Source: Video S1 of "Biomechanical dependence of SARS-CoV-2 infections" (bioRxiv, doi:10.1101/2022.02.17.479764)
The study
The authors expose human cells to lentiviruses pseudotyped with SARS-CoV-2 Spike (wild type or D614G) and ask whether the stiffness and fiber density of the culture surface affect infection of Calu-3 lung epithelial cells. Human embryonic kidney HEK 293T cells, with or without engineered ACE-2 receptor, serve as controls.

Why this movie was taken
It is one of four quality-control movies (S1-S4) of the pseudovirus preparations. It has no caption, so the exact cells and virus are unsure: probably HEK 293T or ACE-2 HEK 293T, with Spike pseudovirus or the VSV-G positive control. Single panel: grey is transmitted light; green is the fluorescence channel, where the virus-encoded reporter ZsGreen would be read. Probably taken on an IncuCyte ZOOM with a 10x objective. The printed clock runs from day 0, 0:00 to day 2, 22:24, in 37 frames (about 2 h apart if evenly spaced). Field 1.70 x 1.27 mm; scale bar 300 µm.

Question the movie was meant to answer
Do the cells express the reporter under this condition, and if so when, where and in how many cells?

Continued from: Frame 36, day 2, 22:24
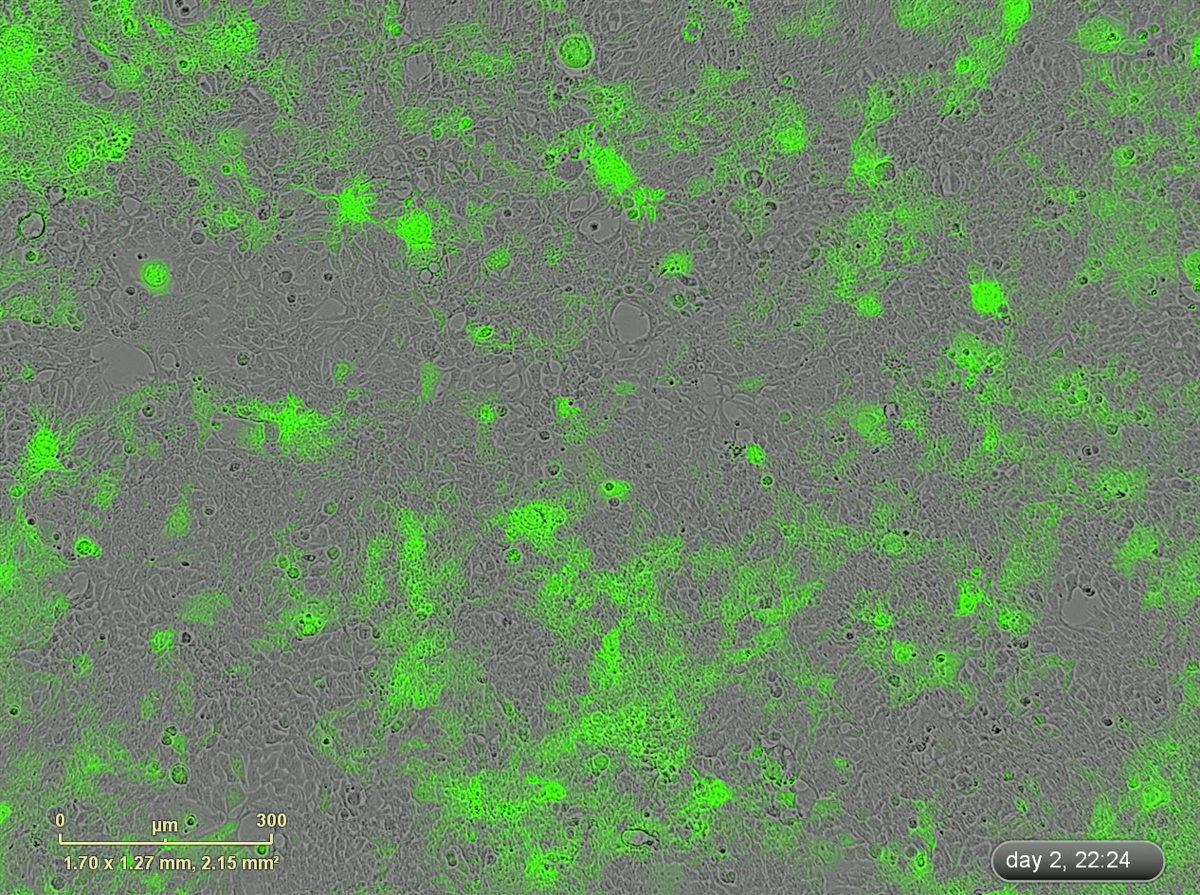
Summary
A pseudotyped lentivirus fuses with a cell, its RNA is reverse transcribed and usually integrated, and the cell then makes ZsGreen. The signal therefore reports entry plus expression. At clock zero, subconfluent cells, probably HEK 293T, show only background haze. A few become positive at 8 h, about twenty by 10 h, roughly two hundred cells or small groups by 20 h, and most islands contain positives by 26-28 h. This spread is probably independent entries becoming detectable at different times. Signal dips by about an eighth between 28 and 32 h, climbs to a peak near 46 h, falls back by roughly 15% by 50-52 h, then rises by about a fifth from 54 to 70 h. A second heavily positive culture filmed on the same clock has similar early dips and rises, so a shared cause, biological or in the display, is likelier than local loss of infected cells. Throughout, positive patches persist among dark areas, fitting inheritance by daughters without viral spread. Meanwhile the cells proliferate and crawl into a nearly continuous sheet, though a few gaps remain open. Individual positive cells round, bleb and respread. A few cells probably die, but widespread detachment never appears.

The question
The movie clearly shows that cells express a reporter. The 0 h frame has no distinct positive cells; the 8-10 h frames show the first, 20 h many, and 28 h positives across nearly all islands. Expression then persists to 70 h as scattered intense cells and broad moderate patches, most prominent at the upper left and below centre. Many cells are positive, but never all; without segmentation I cannot give a reliable percentage, and haze and display limits blur the threshold. The three companion movies help with the cause. Video S3 turns positive as early and as densely as this one; S2 has only a few positive cells by 24 h and scattered ones at 70 h; S4 stays dark, and the source describes it as cells without ACE-2 and without infection. In earlier work with a ZsGreen lentivirus, Spike particles infected only ACE-2 cells, at titers about a hundredfold below VSV-G, which infected both lines (PMC7291041). This movie is therefore probably a VSV-G positive control, and Spike-specific or ACE-2-dependent entry should not be read from it. That is inference: the envelope, cell line and time of virus addition are not labelled.

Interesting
Broad, intense cells remain recognisable as single bodies to 70 h while the surrounding population grows. One rounded at 8 h and blebbed at 10 h, respread as one wide cell, then repeated the sequence at 32-36 h, about one cell cycle later; a neighbour did the same at 42-46 h. Repeated mitosis with failed cytokinesis, making polyploid cells, would explain this, but fusion or arrest remain possible. I am fairly sure of the sequence, less so of the cause. Nuclear and membrane labels, with lineage tracking, would separate these explanations.

Weak expression is widespread at 28 h, yet some of those regions, such as left of centre, look mostly dark later. Unintegrated lentiviral DNA gives only transient expression in dividing cells (PMC7600637), so growth could dilute such signal; cell movement and faster growth of dark cells could mimic this. The dark S4 culture argues against reporter plasmid alone lighting up cells, if its virus was prepared the same way. Confidence is low to moderate. Integrase and reverse-transcriptase inhibitors, plus passaging with flow cytometry and integrated-copy PCR, would test it.

A few gaps stay open or widen while others close. Contractile tension at the edges may balance crawling, or the local surface may adhere poorly. I am confident of the uneven closure, not the cause. Myosin inhibition, traction-force imaging and uniform matrix coating would help decide.

